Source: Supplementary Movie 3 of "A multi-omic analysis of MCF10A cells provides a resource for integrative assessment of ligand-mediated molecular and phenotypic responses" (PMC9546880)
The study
The authors treat MCF10A cells, a non-transformed human mammary epithelial line, with a panel of ligands (EGF, HGF, OSM, and BMP2, IFNG or TGFB each with EGF; PBS as control) and measure molecular and cellular responses over 48 h.

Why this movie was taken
It is one of seven live-cell movies, for the ligand treatments and PBS. Cells on collagen-1 were kept 18 h in medium without EGF or insulin, then given ligand at 0 h; the protocol's doses are 20 ng/ml IFNG (interferon gamma) and 10 ng/ml EGF. Single panel, phase contrast, no fluorescent marker; IncuCyte FLR, 10X objective, one image every 30 min for 48 h. The clock is printed at lower right. No scale bar.

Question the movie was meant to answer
How do the number, shape, arrangement and movement of the cells change, if at all, over 48 h in this treatment?

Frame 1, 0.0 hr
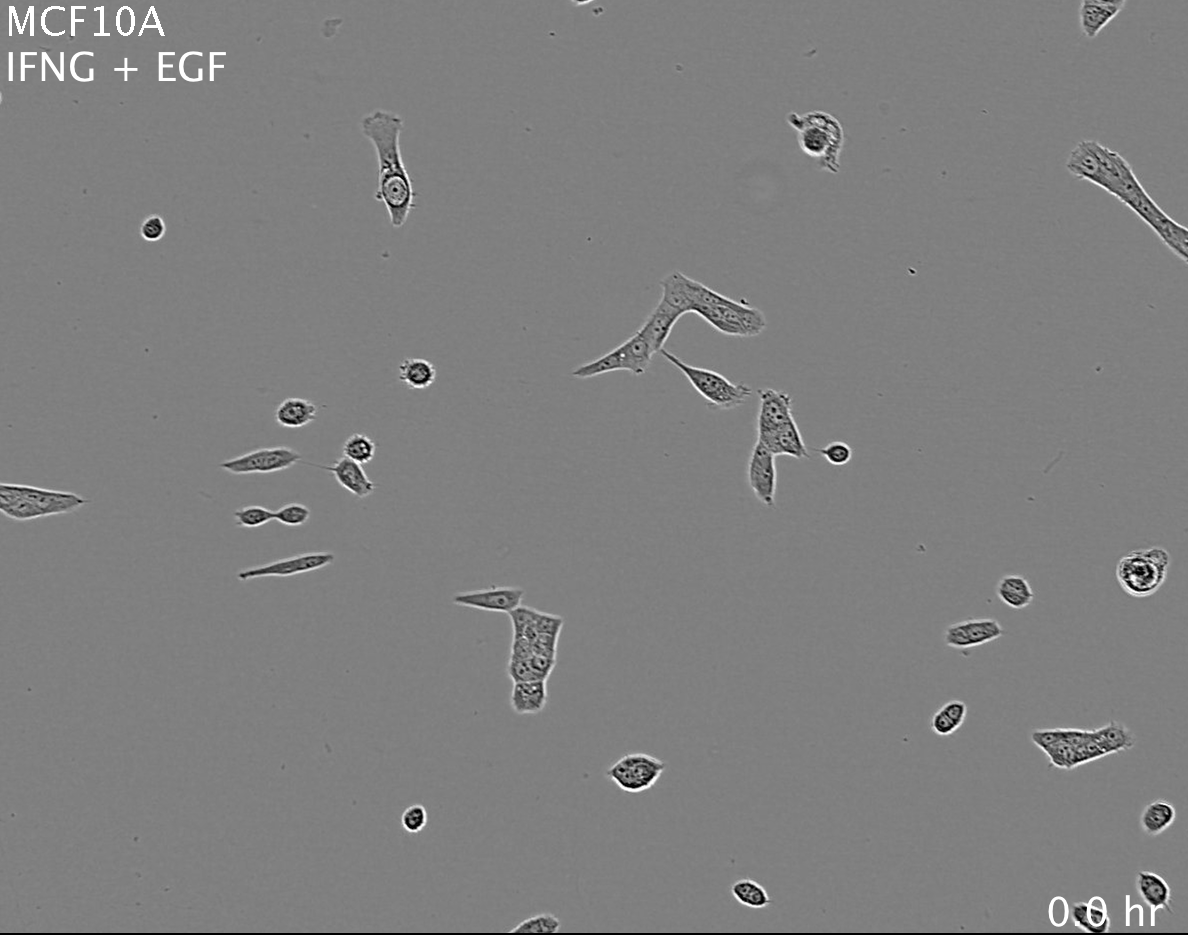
MCF10A cells are non-transformed mammary epithelial cells that grip collagen through integrins, join their neighbours through E-cadherin junctions, and depend on supplied growth factor to spread, crawl and enter the cell cycle. EGF normally supplies that drive: its receptor signals through ERK and PI3K-AKT to promote lamellipodia, migration and proliferation. Interferon gamma works through a separate receptor, JAK1/2 and STAT1, inducing IRF1 and antigen-presentation genes, and in many epithelia it slows growth or promotes death. The experiment asks what the cells do when both signals arrive together.

At time zero the population still reflects 18 hours without EGF or insulin. The cells are sparse and poorly spread, and much of the collagen is bare. Many singles are small, rounded and phase-dense, while others are narrow spindles with few broad lamellipodia, as expected when little signalling drives Rac and actin protrusion. Cells that have neighbours hold together in small, smooth-edged islands and strips, so cell-cell adhesion survived the starvation. Two small cells joined by a thin bridge may be recent daughters, but one frame cannot establish that. A few granular or vacuolated cells look stressed, perhaps dying. One large, round cell standing alone already has nested outlines, as if it held another cell or a big vacuole, so that structure predates the ligands. Movement cannot yet be judged, so this is the baseline for spreading, motility and number.

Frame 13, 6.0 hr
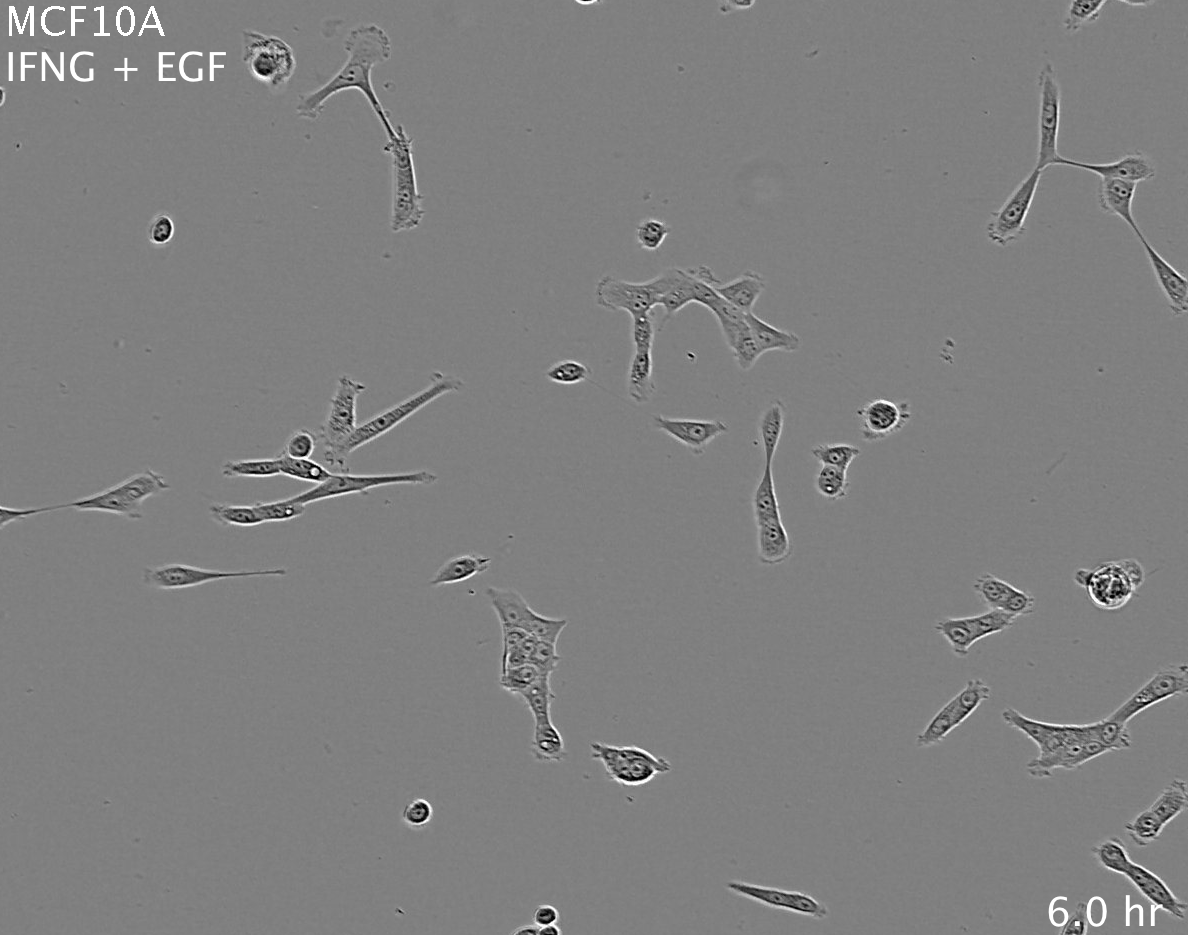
The cells have left their starved, quiescent posture and begun to crawl, the response expected of EGF driving Rac and actin protrusion through ERK and PI3K. For the first 2 h they mainly ruffle and push out short edges. From about 3 h many draw out into long, polarised bodies with a broad front and a thin trailing process, probably because the rear releases collagen more slowly than the front advances.

Islands loosen as their members pull in different directions: the upper strip opens into a branched chain, and two cells stretch a thin tether between them before parting. Contacts also re-form, and the central island regains a pair that had briefly separated, so adhesion is being remodelled rather than lost.

One cell rounds up at 3 h and is replaced by small round daughters at 4 h, too soon for a full ligand-driven cycle, so it was probably already past G1. A few round cells stay put. No restraint attributable to IFNG is visible yet.

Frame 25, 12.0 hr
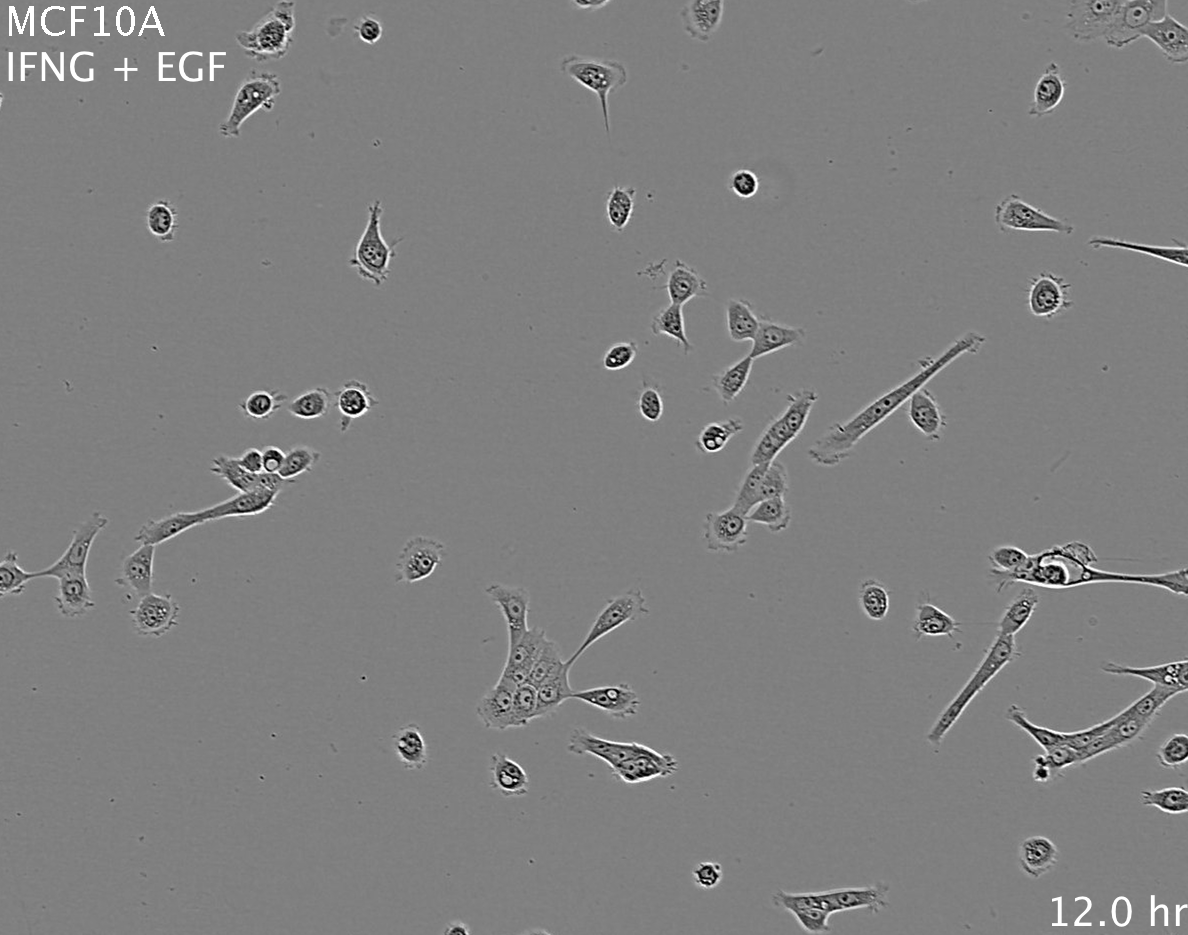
The cells are now dispersing, as protrusion and contractile pull strain their contacts. The upper chain thins into an arch, then a fine tether, and by 12 h is singles, a pair and a trio. The upper-left chain loses one member by 11.5 h, and its last tether parts by 12 h.

The narrow central strip breaks at 7.5 h, and here the cells divide as well as recoil. Its end cell is a tight sphere at 7.5 h and two cells at 8 h, which respread as a pair by 9 h. The upper piece holds two dense bodies joined by a thin bridge at 7.5 h and three nuclei by 9.5 h, so a second cell probably divided there. Like the division at 4 h, these come too early for a full ligand-driven cycle, so the cells had probably passed G1 already.

Adhesion is still competent: strip-derived cells and neighbours gather into a new cluster by 10-11 h, while the lower island holds together with two members reaching outward. This looks like scattering with continual rejoining, probably EGF-driven, rather than loss of epithelial identity.

The large granular cell repeatedly spreads and retracts before becoming very long, and the nested cell extends long processes around a vacuole that seems to hold a round body. I would therefore withdraw "perhaps dying" for these two. No IFNG effect can be isolated yet.

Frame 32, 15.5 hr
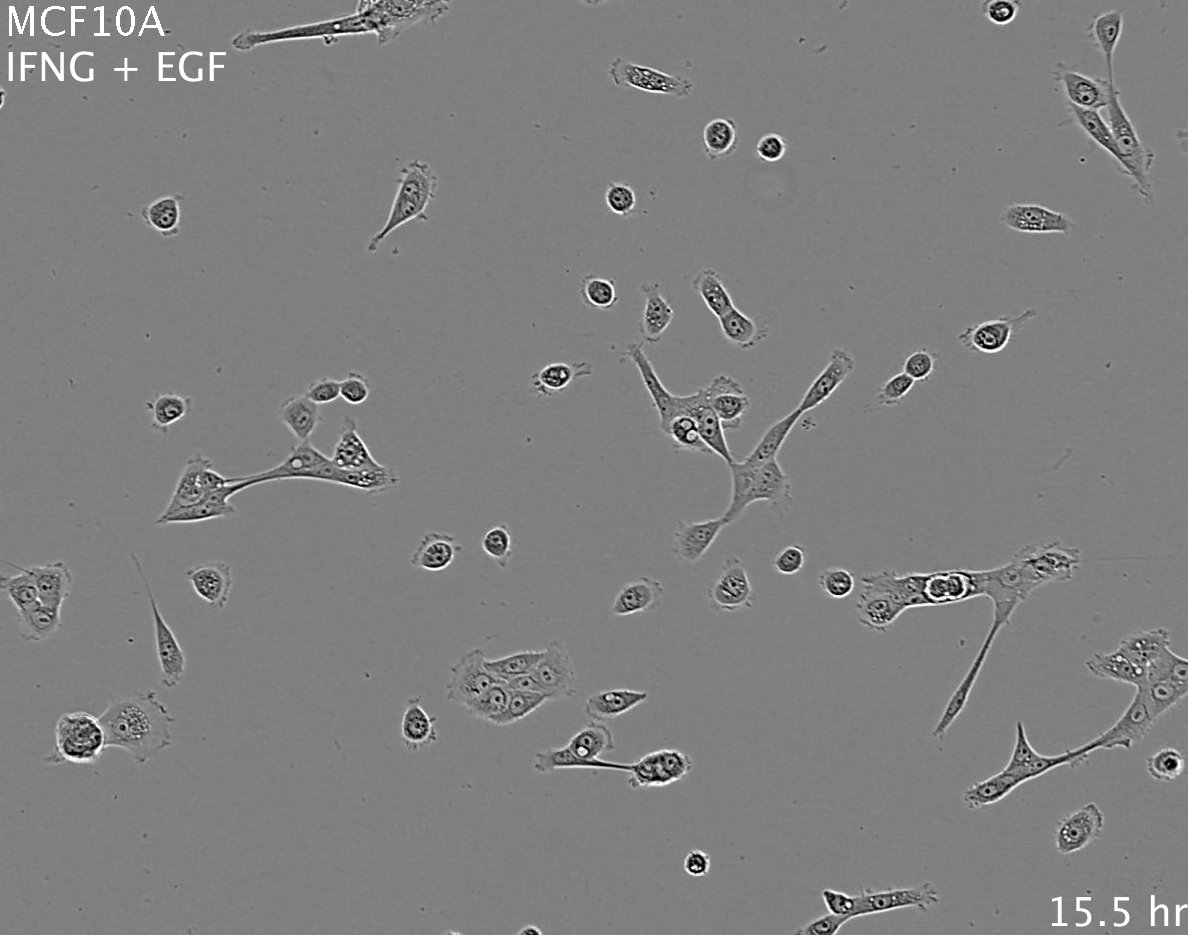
The cells keep crawling, and three of them divide in this interval. A cell at the right-hand margin is round at 12.5 h and two at 13 h, and a single above the left arch rounds at 13 h and is two small daughters by 13.5 h. The small cell next to the very long one rounds by 14.5 h, shows a dense central bar consistent with a metaphase plate at 15 h, and gives way to two small daughters by 15.5 h. Entry into the cycle after ligand addition is plausible by now, but these cells' earlier history isn't established. Thus IFNG has not blocked every division by this time, though a few events say nothing about rate.

The very long cell collapses into a round body against the central cluster between 12.5 and 13 h, probably as its rear releases and actomyosin contracts. The vacuolated cell beside the cluster is drawn in too. That cluster compacts by 14 h, then pulls out into a branched network.

The lower island sheds outward-reaching cells yet closes into a compact, smooth-edged group, so scattering and cohesion coexist. Cells also enter at the edges, so net growth remains uncertain.

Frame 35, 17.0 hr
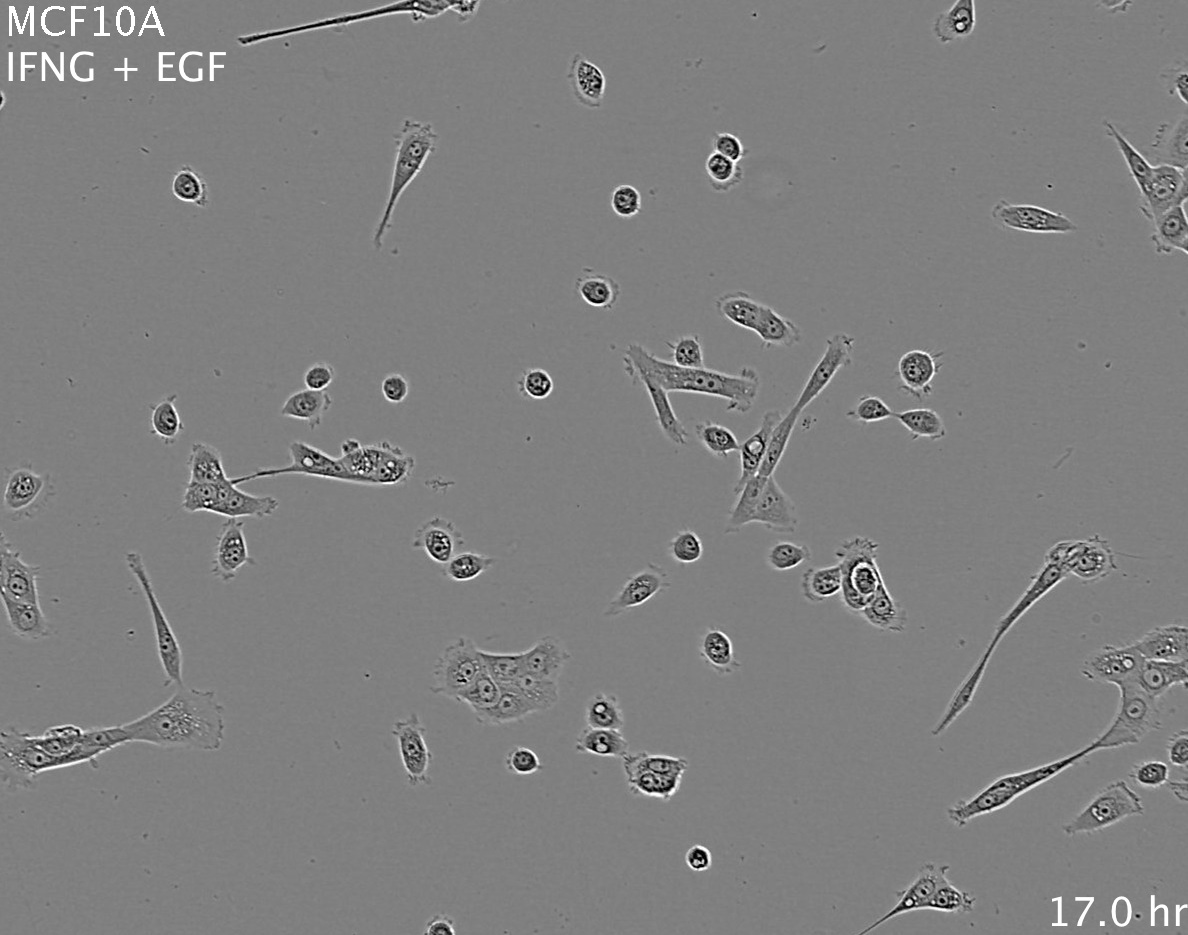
The cells are rearranging through a tug-of-war between crawling and adhesion. In the strip right of centre, the bridge narrows by 16 h and parts by 16.5 h. One side recoils into a compact cluster that is already reaching out again by 17 h; the other stays a long, taut strand. Such fast recoil suggests actomyosin tension stored along the strip.

The central network also splits by 16 h. One member of its upper group spreads into a broad, elongated cell, while a vacuolated neighbour leaves, reaches the lower strand by 16.5 h and flattens along it. Below the lower island, a tethered cell lets go between 16.5 and 17 h and rounds up. Two vacuolated cells beside it have moved together, so their pairing is not a division.

The large rounded cell at lower left respreads, so its rounding was reversible. A cell in the left arch rounds at 16 h, but no division can be confirmed. An IFNG effect still cannot be separated.

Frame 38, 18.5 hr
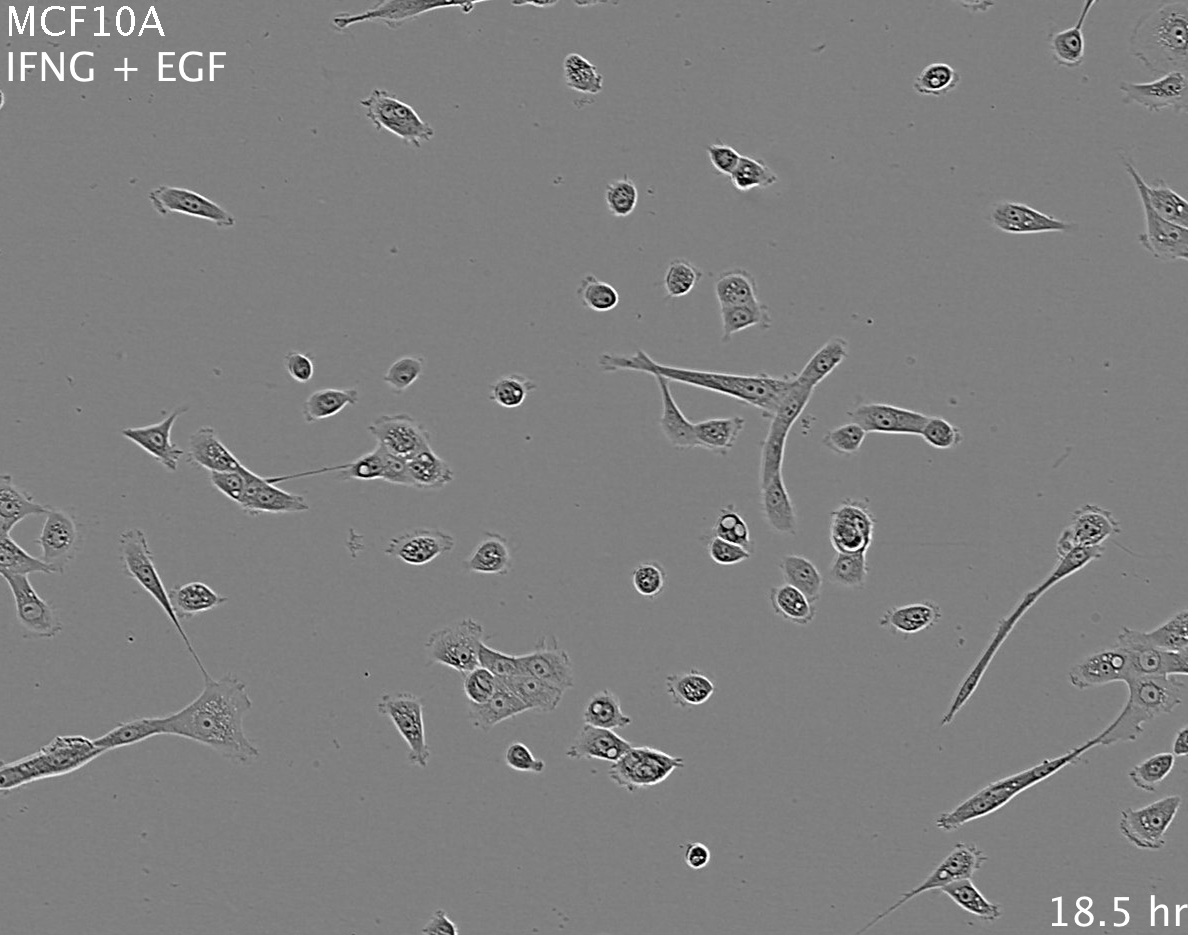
The cells make and drop contacts within an hour or so as they crawl, so their junctions seem strong enough to carry pull yet easily remodelled. The broad, elongated cell of the upper central group advances steadily and meets the strand by 18.5 h, its rear drawn into a thin tail, so the groups that split by 16 h are rejoined. The vacuolated cell slides down that strand, its vacuoles enlarging, then detaches and ends beside a small single cell.

To the right, a round cell drops onto a neighbouring pair by 17.5 h, making a trio by recruitment rather than division. The tailed cell at upper left keeps its trailing process until 18 h, then shortens by 18.5 h, supporting slow, then abrupt, rear release.

The lower island stays cohesive, but one member becomes rounder and denser at 18.5 h, perhaps entering mitosis. No new division is confirmed, and no cell clearly dies.

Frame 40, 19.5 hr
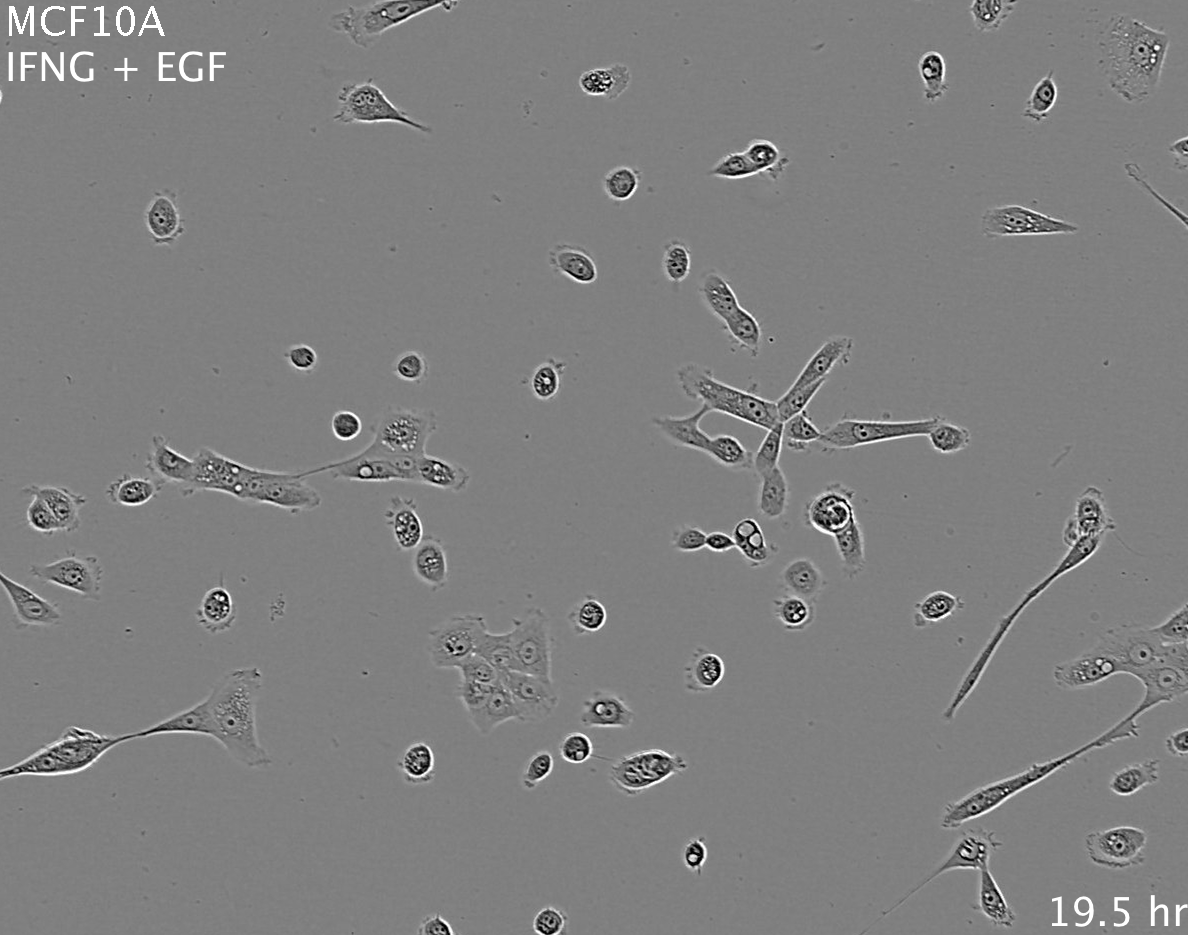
Cells are now dividing without leaving their groups. The dense member of the lower island was indeed in mitosis: by 19 h two smaller cells occupy its place, and by 19.5 h both have flattened into the sheet. The island thus grows from six visible cells to seven by division, not recruitment, and junctions probably keep the daughters in place. The small cell touching the vacuolated one is also replaced by two round cells at 19 h, which line up as a chain by 19.5 h. This is probably a second division, although its metaphase was not caught. IFNG has therefore not stopped proliferation, but slowing cannot be excluded.

Elsewhere, the tug-of-war continues. The central strand thins to a tether at 19 h, yet holds and shortens again by 19.5 h as the right-hand trio joins it. The long cell tethered to the broad lower-left cell lets go by 19 h and shortens within that half hour, as expected when its adhesion fails under tension.

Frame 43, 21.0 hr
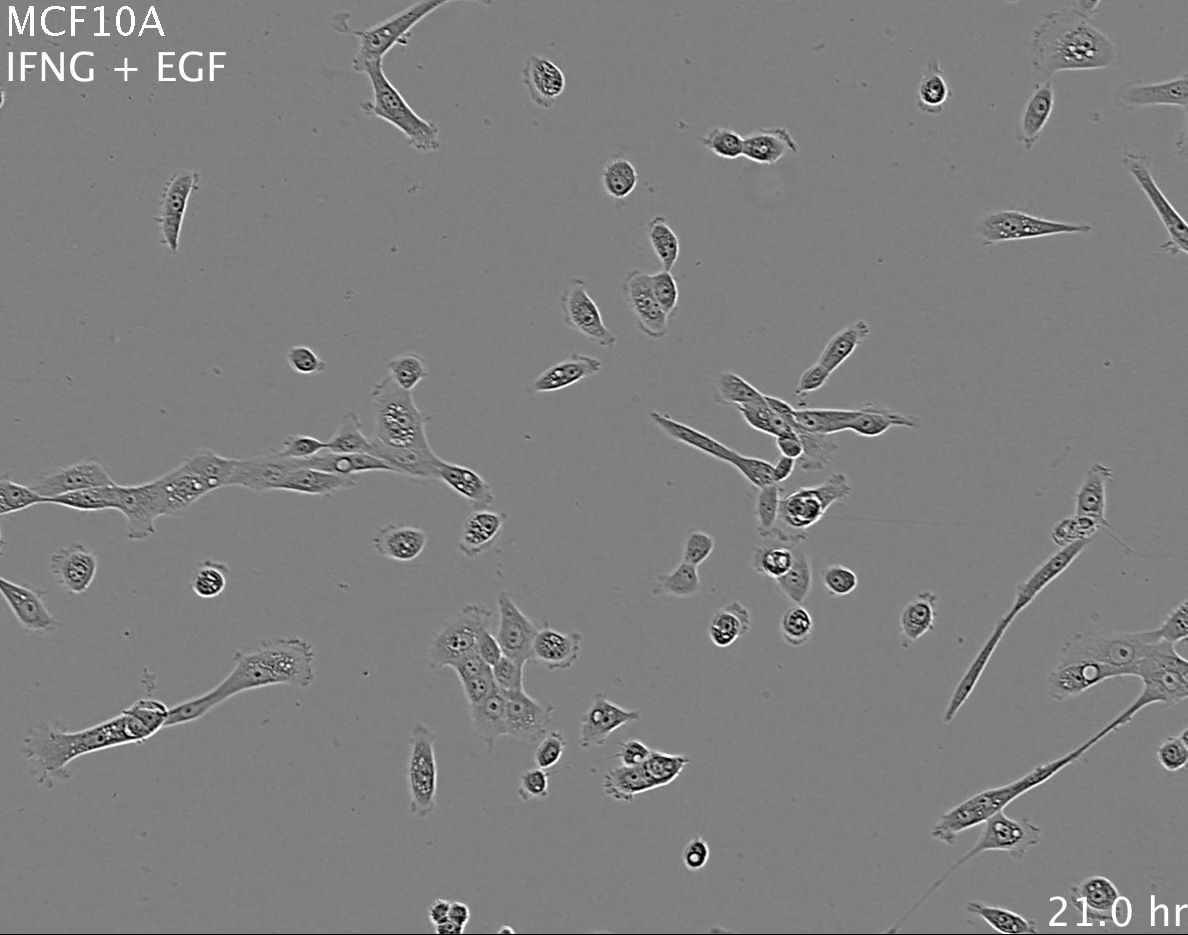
The cells have entered a burst of division, with three clear mitoses in 90 minutes. The round cell above the left strand and one below the lower island are each replaced by two small round daughters at 20 h. A lower-island member rounds at 20 h, shows a plate-like dense bar at 20.5 h and yields two small cells by 21 h. A cell in the right-hand network rounds with a similar bar at 20 h, probably a fourth. Round daughter pairs also appear at 18-21 h in the movie of EGF alone, and starved MCF10A cells in other work enter the cycle within 24 h of EGF plus insulin, through ERK and AKT (PMC5886578). These are therefore probably EGF-driven cycles that IFNG has not prevented, although a change in rate would need counting.

Daughters respread within about 30-60 min and some rejoin neighbours, helping bridge the left-hand groups into one long strand. A vacuolated single also docks on the lower island. At lower left, the long cell recoils against its broad neighbour by 20 h, then spreads outward again, so its collapse was contractile, not death.

